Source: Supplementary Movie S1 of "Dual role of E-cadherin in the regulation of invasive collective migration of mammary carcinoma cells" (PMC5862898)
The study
The authors compare how cultured epithelial and carcinoma cell lines move and how neighbouring cells relate to one another, concentrating on the mouse mammary carcinoma line 4T1 and the adhesion molecule E-cadherin.

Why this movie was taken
It is part of the first survey of cell lines, all untreated. Four labelled panels: 4T1 (top left, mouse mammary carcinoma), MDCK (top right, normal dog kidney epithelium), MCF10A (bottom left, non-tumorigenic human breast epithelium) and H1299 (bottom right, human non-small cell lung carcinoma). Cells were plated sparsely, to limit chance contacts, on dishes coated with 10 µg/ml fibronectin and filmed from 24 h after seeding. Phase contrast, 10x objective, no fluorescent marker; grey levels are optical contrast only. One frame every 5 min; printed clocks start at 0 min and reach 510 min (top panels) or 505 min (bottom panels) in the last frame. Scale bar 10 µm. A flat grey block over the top panels in the last frame looks like a file fault.

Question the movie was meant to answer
How do the cells of each line move, and how are they arranged relative to their neighbours over time?

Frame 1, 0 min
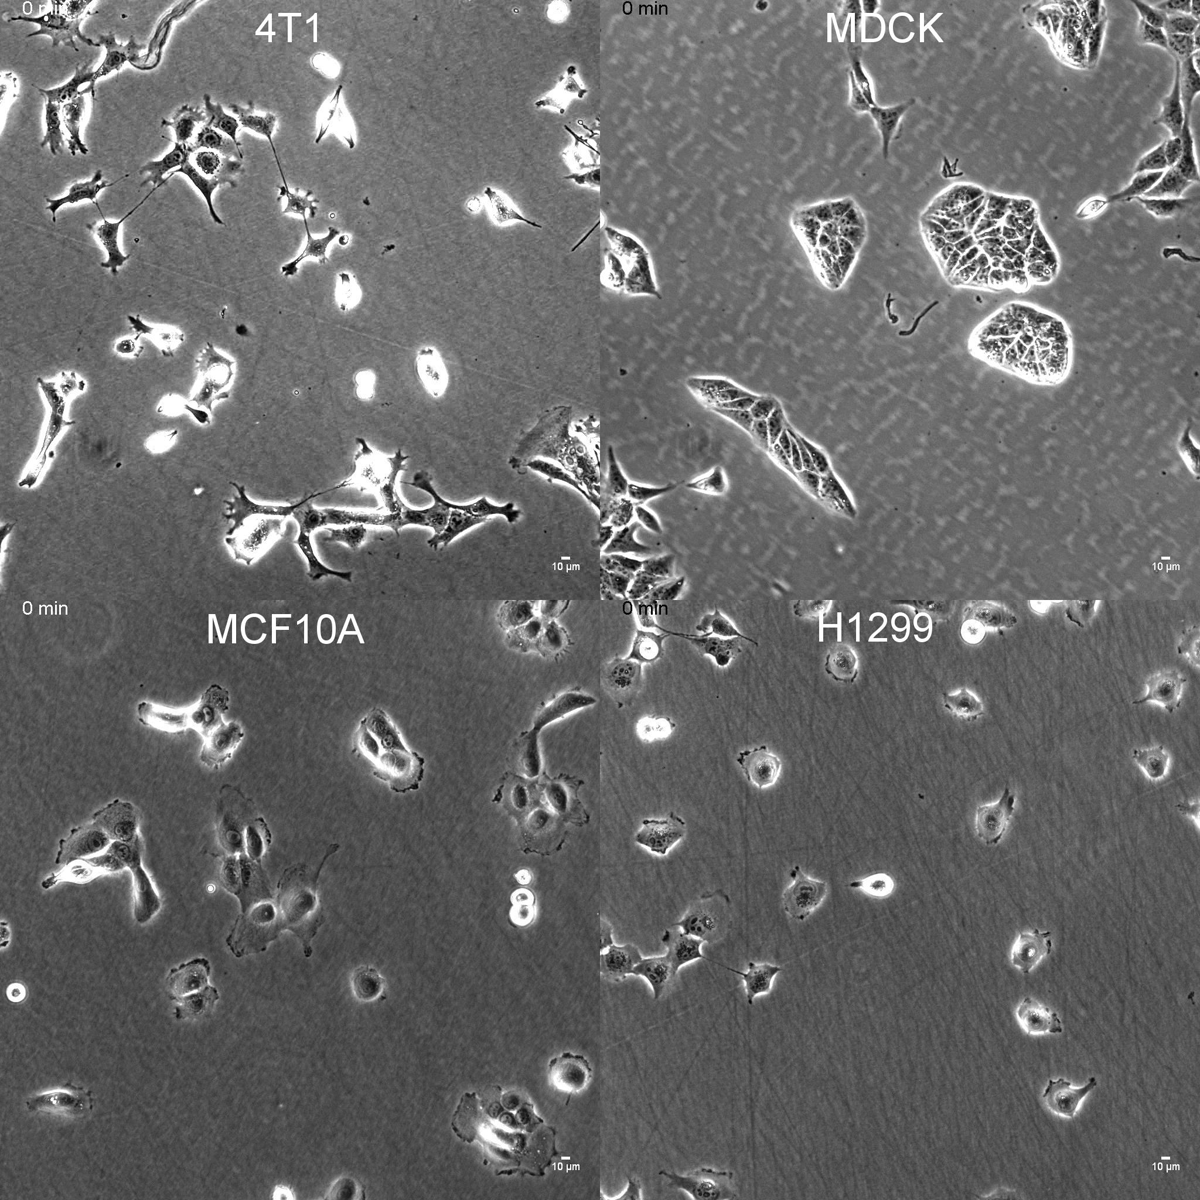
Each line here shows a different balance between two machineries. Integrins grip the fibronectin while actin-driven protrusions and myosin contraction pull the cell along; at cell contacts, cadherins, chiefly E-cadherin in epithelia, bind neighbours and couple their actin cortices. When adhesion between cells dominates, cells normally stay packed; when traction wins, they separate, and intermediate strengths could let cells move while staying linked or exchanging partners. The movie will test which of these each untreated line does, with plating kept sparse so that grouping is less likely to be chance.

After a day on the dish, MDCK cells already form mostly compact islands with tightly apposed cells and smooth outer edges, as expected of strong junctions and probably a contractile rim. MCF10A cells sit in small, looser groups, with broad ruffled lamellae facing free substrate. H1299 cells are mostly solitary, with a few touching. The 4T1 cells are spiky and elongated, and many join into open, branching chains; thin processes span gaps between some bodies, which may be retraction fibres from cells that moved apart or extensions reaching out. Rounded, refractile 4T1 cells are probably weakly attached, dividing or dying. One frame cannot show whether these groups arose by division, by meeting or by incomplete separation.

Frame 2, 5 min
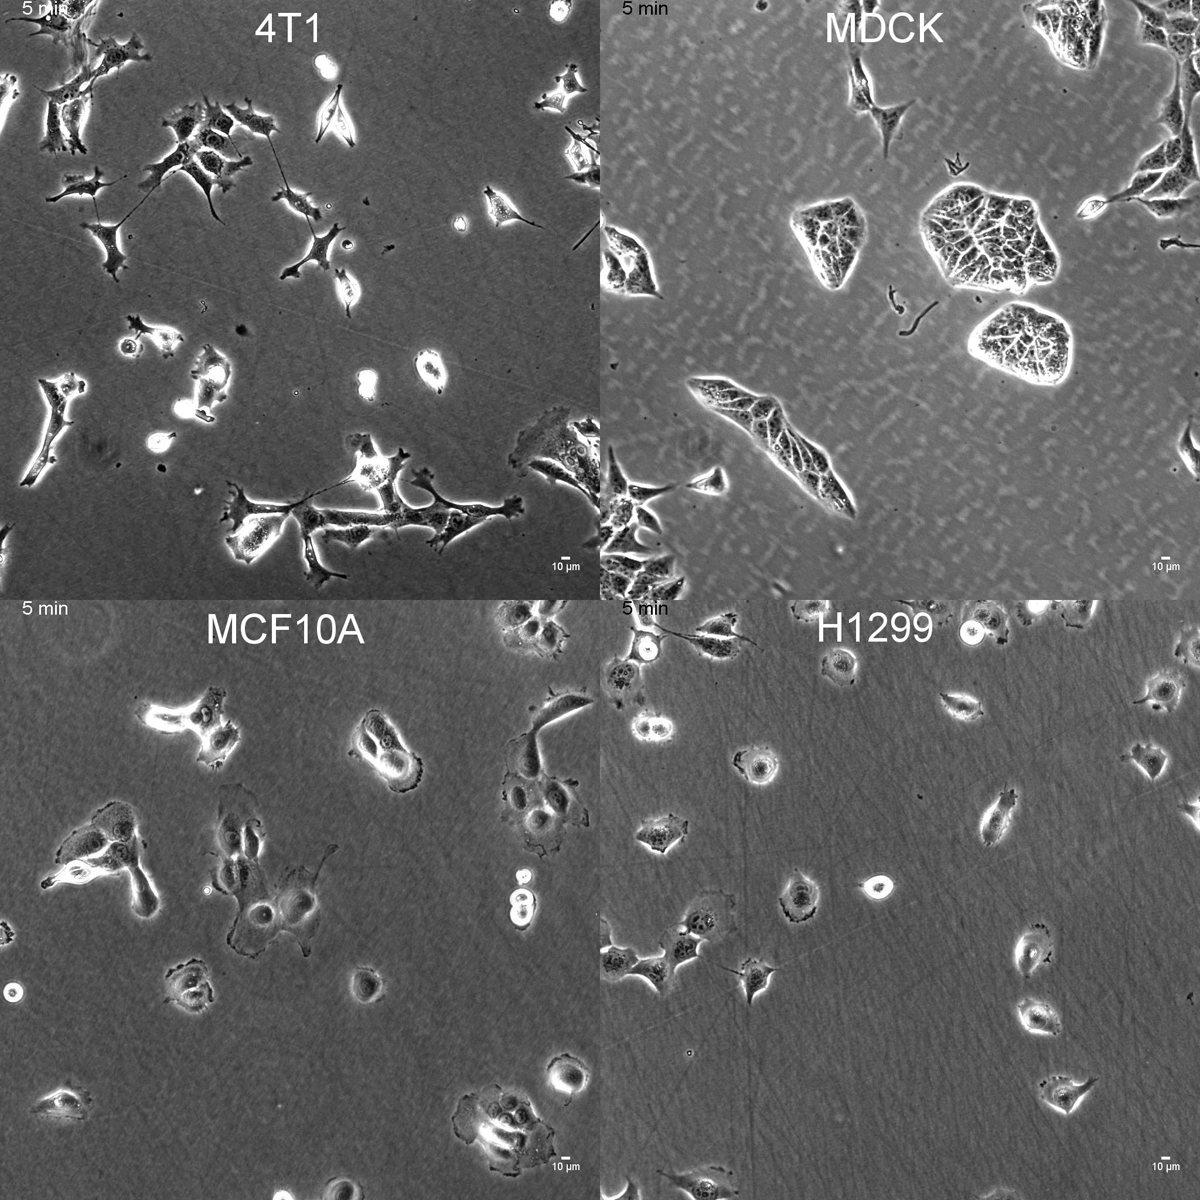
Five minutes is enough for the cells to remodel their edges, but not to change who neighbours whom. In 4T1, actin-driven protrusions turn over quickly while the links hold. One tethered cell draws in its side spikes and lengthens along its two threads, as if stretched between its neighbours, and a chain cell broadens a spike into a fan-shaped lamella. The threads stay taut and unbroken, so they probably bear tension, though whether cadherin anchors them cannot be seen. A rounded cell in the upper group flattens and sends out a protrusion, so its rounding was probably temporary loose attachment rather than death.

H1299 cells also reshape, several becoming more elongated, yet the thin thread joining one cell to its group is still in place, so even these mostly solitary cells can stay tethered for a while. MCF10A edges ruffle while the groups persist. MDCK islands barely change in outline, consistent with strong cohesion, but this interval is too short to compare migration.

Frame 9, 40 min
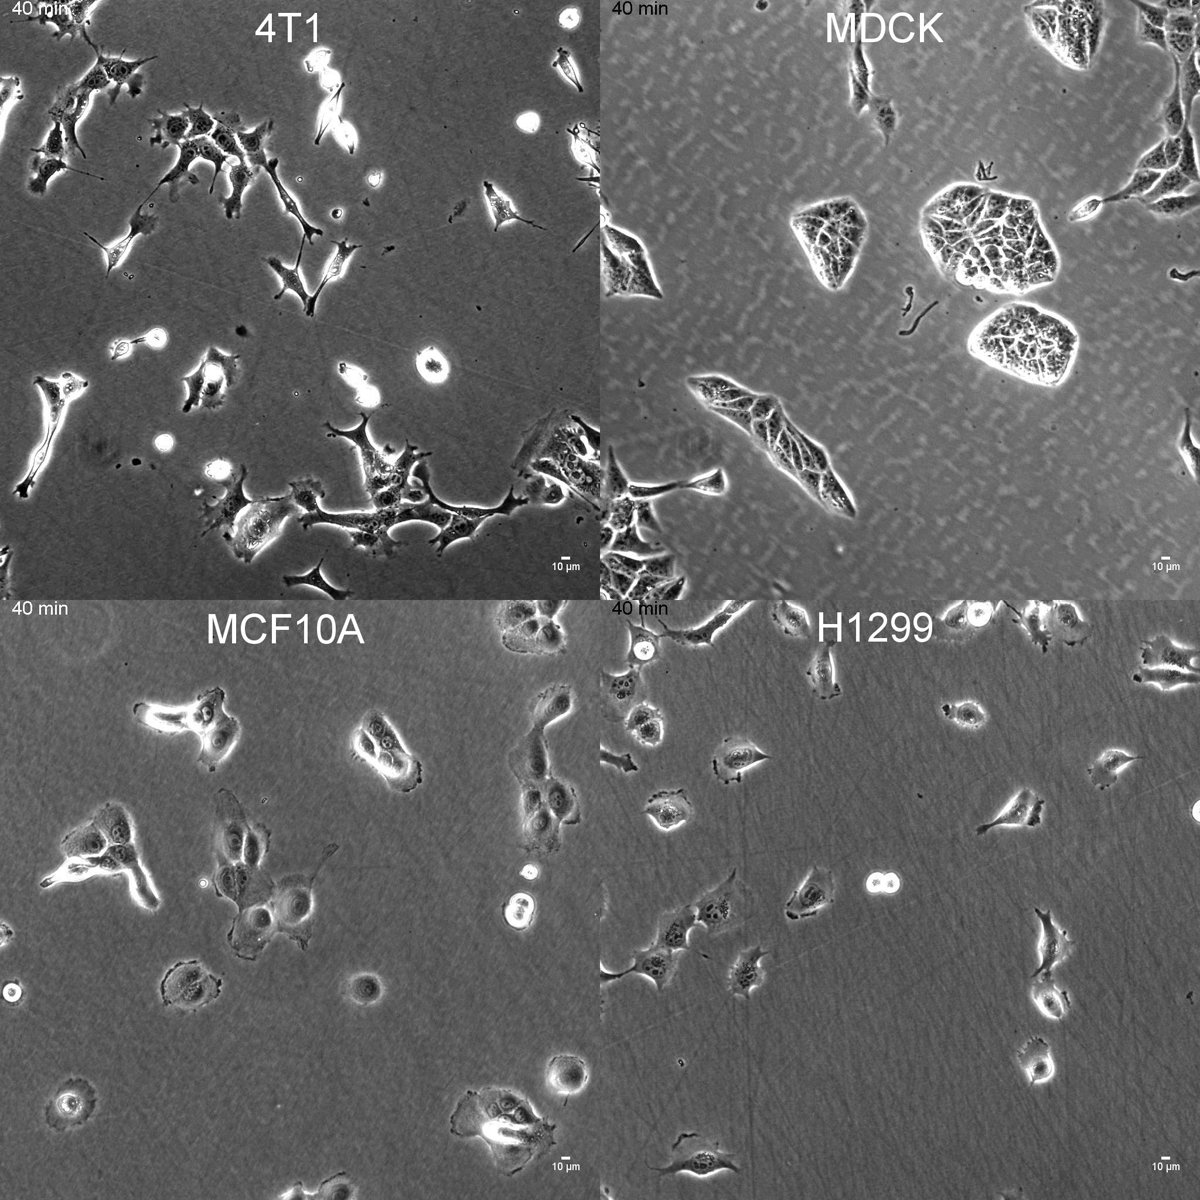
4T1 cells are already trading neighbours while the chains persist. A lone cell below the upper chain reaches the chain's end cell within about 10 min, slides alongside it and stays as a new link. Above it, the taut thread back to the cluster gives way to elongated cell bodies, so threads can probably be reeled in or used as paths. Losses occur too: a cell on the lower chain stretches its connection until it parts at about 20–30 min, then moves off alone. Another leaves its neighbour, rounds up and travels to the lower group's edge. Contacts here seem strong enough to bear load yet readily released.

MDCK islands barely shift, and MCF10A groups change shape without losing members. H1299 cells crawl and repolarise mostly singly; one rounded cell divides, so some touching pairs are sisters rather than cells that met.

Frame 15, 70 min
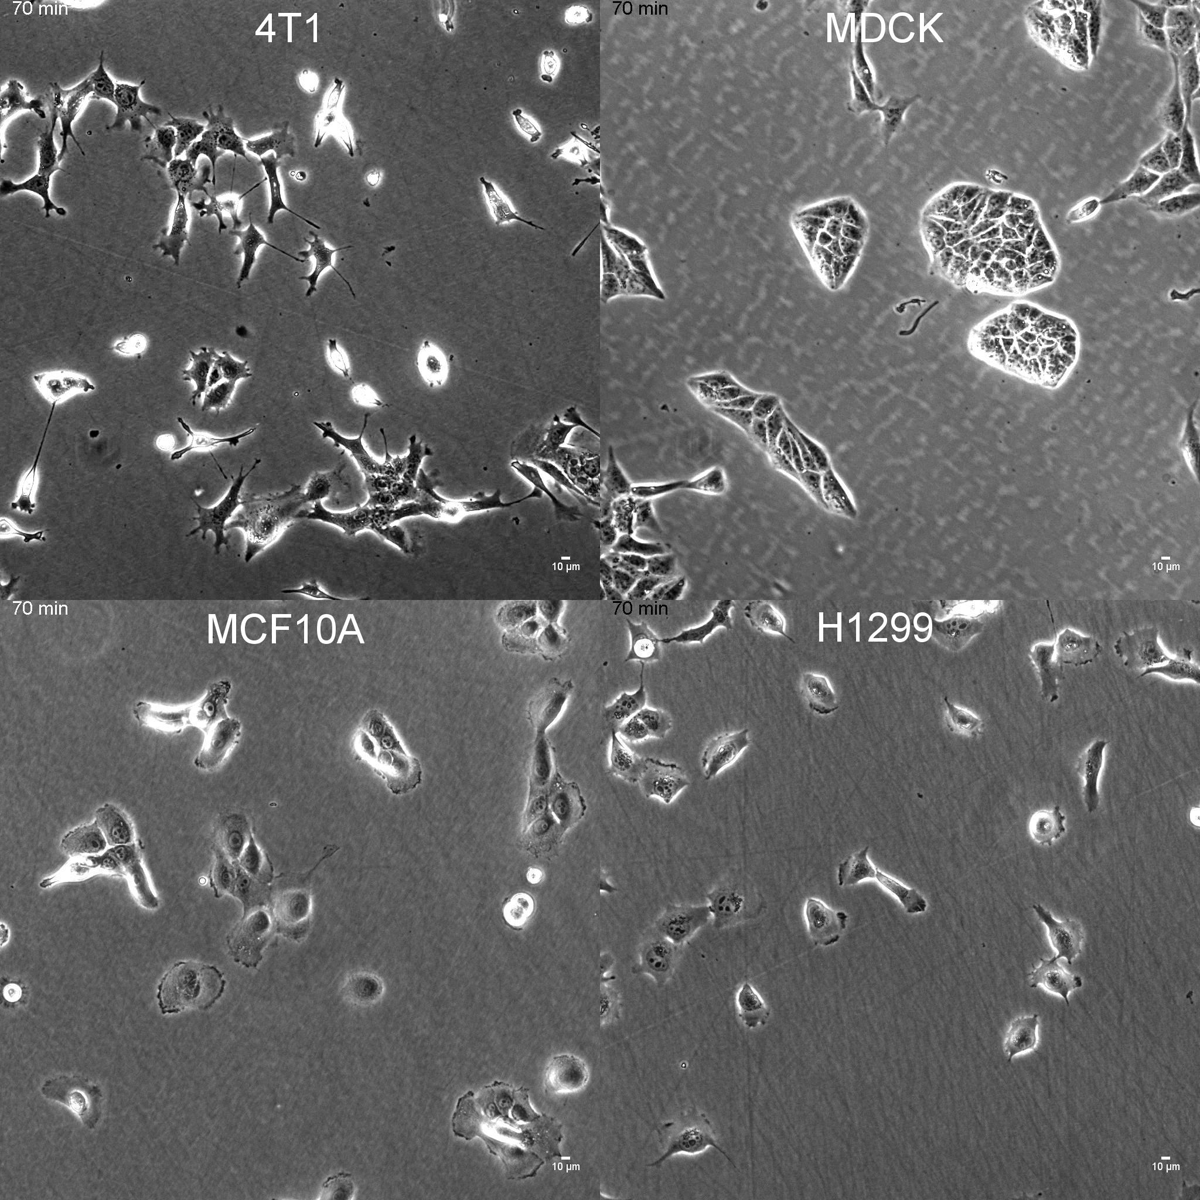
4T1 cells keep cycling between pulling apart and reattaching, and some threads now have a visible origin. In the long pair beside the lower chain, two bodies draw apart over 30 min, thinning the bridge to a taut thread. This supports some threads being tethers left by incomplete separation, although a late bridge between sisters is possible. The opposite happens at the upper cluster: a tethered outlying cell shortens, rounds briefly at about 50 min and spreads against its neighbours, so traction or tether contraction probably hauled it in. The lower chain also gains a link: its far end stretches across open substrate and meets the neighbouring group by about 50 min, then stays attached.

Below the upper cluster, a linked pair lets go of the chain and of each other by 50 min, compacts, then respreads; by 70 min a thin process spans their gap. The rounded cell that had travelled to the lower group spreads against it, then slips off beside another rounded cell, so touching does not guarantee staying.

MDCK islands hold still. MCF10A groups keep their members, while a solitary cell polarises into a fan. The H1299 daughters spread, still touching.

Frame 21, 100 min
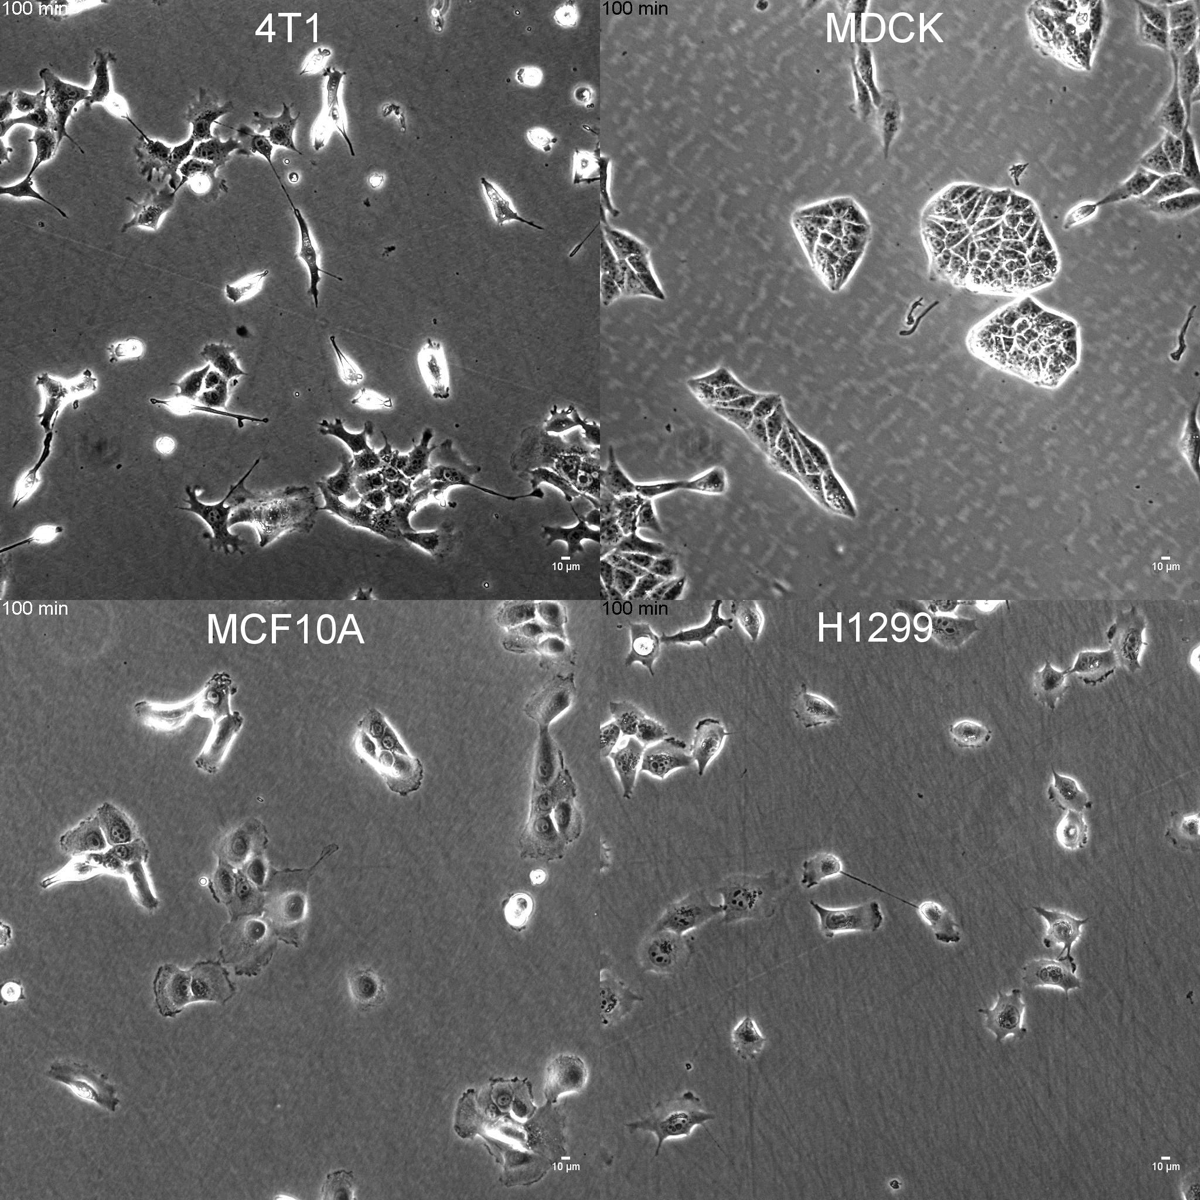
4T1 cells now lose, regain and swap partners within half an hour. Below the upper cluster, one neighbour retreats while an outlying cell stays behind, drawing their link into a long thread; the outlier stretches into a spindle, as expected under tension. Beside it, another cell rounds up, trails a brief link to the spindle and is alone by 100 min, yet a third tethered cell is pulled back against the cluster. The long pair's thread also fills with cell body from about 90 min, so a tether can probably guide reunion. A spiky cell abandons its rounded partner for the compact group nearby. In the lower chain, cells pack into a denser sheet, and its link to the neighbouring group thins to a thread without breaking, suggesting cohesion persists despite the turnover.

Threads are not special to 4T1: the H1299 daughters that divided at 30–40 min crawl apart on one, so this thread is probably a late division bridge. Other H1299 cells meet. MCF10A groups spread but hold together; an apparently single cell resolves into two without visible rounding, so probably overlapping cells sliding apart. MDCK neighbours stay packed, but two neighbouring islands are not fixed: one pushes out a corner until their edges nearly or just meet by about 100 min.

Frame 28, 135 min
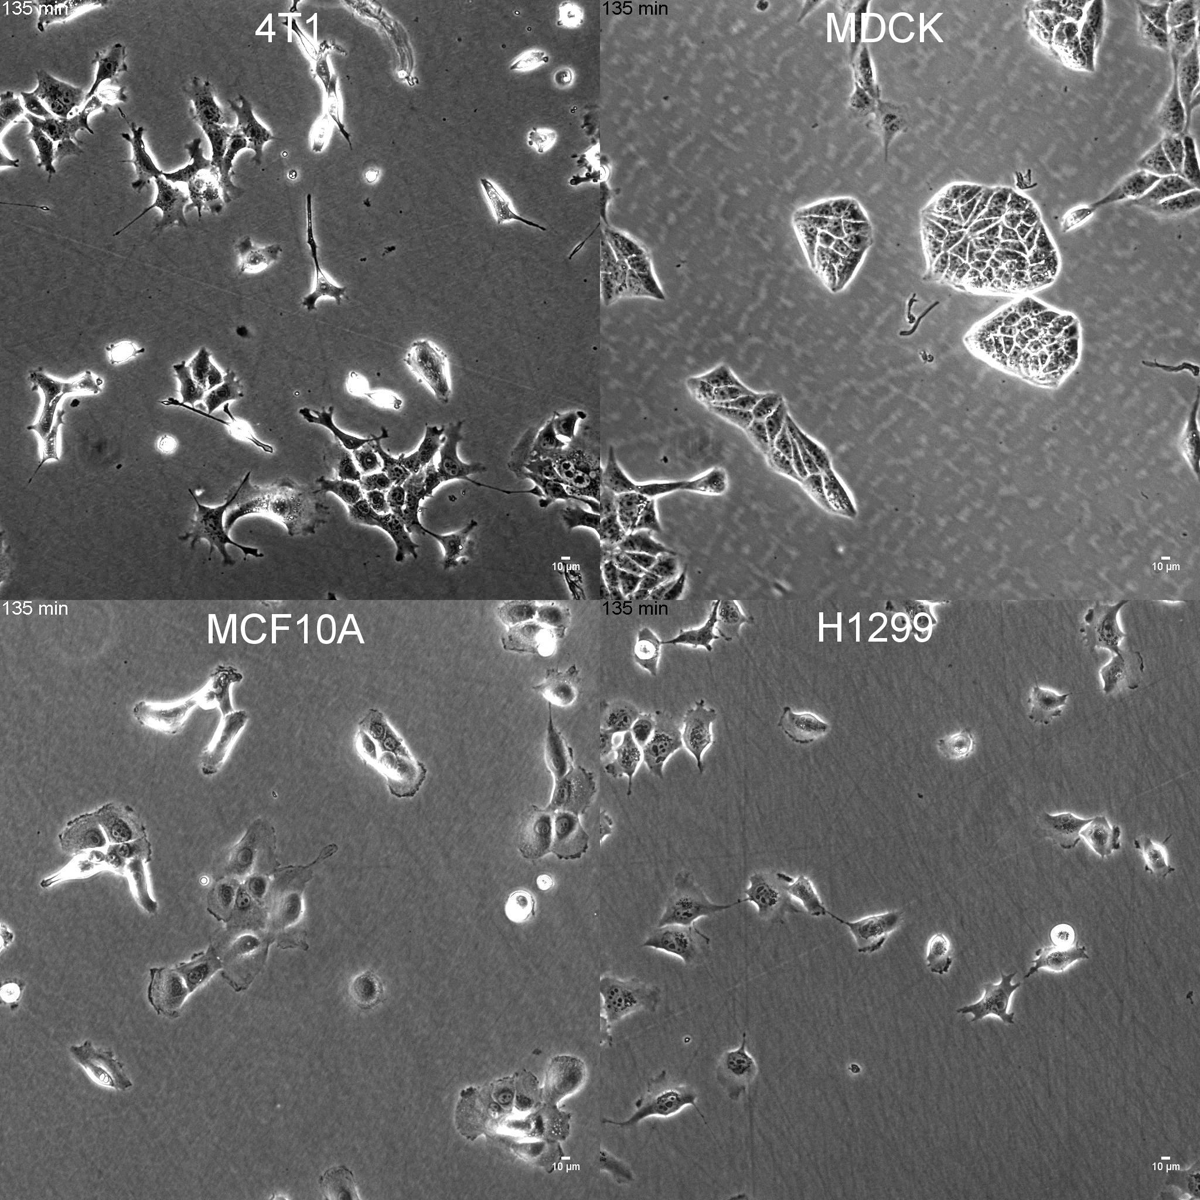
4T1 cells show both fates of a tether in this interval. The stretched spindle below the upper cluster keeps its thread until about 120 min, loses it by 125, then retains a long tail behind a spreading front. Its traction probably exceeded what the adhesion or thread could bear. In the long pair beside the lower chain, the outlying body is drawn back against its partner by about 120 min, confirming that separation can reverse. Another outlying cell shortens towards its rounded neighbour until they touch.

At the small compact group, the bright cell slides along its neighbours' edge towards the end of its forward process, leaving a thin tail. Contacts can therefore shift without cells fully separating. The rounded loner respreads, while the dense lower sheet stays packed.

H1299's long thread disappears and several cells form a loose chain, so chains alone do not distinguish 4T1. Another H1299 cell rounds up, possibly for mitosis. One MCF10A link narrows as a nearby pair reaches the central group; MDCK islands stay compact.

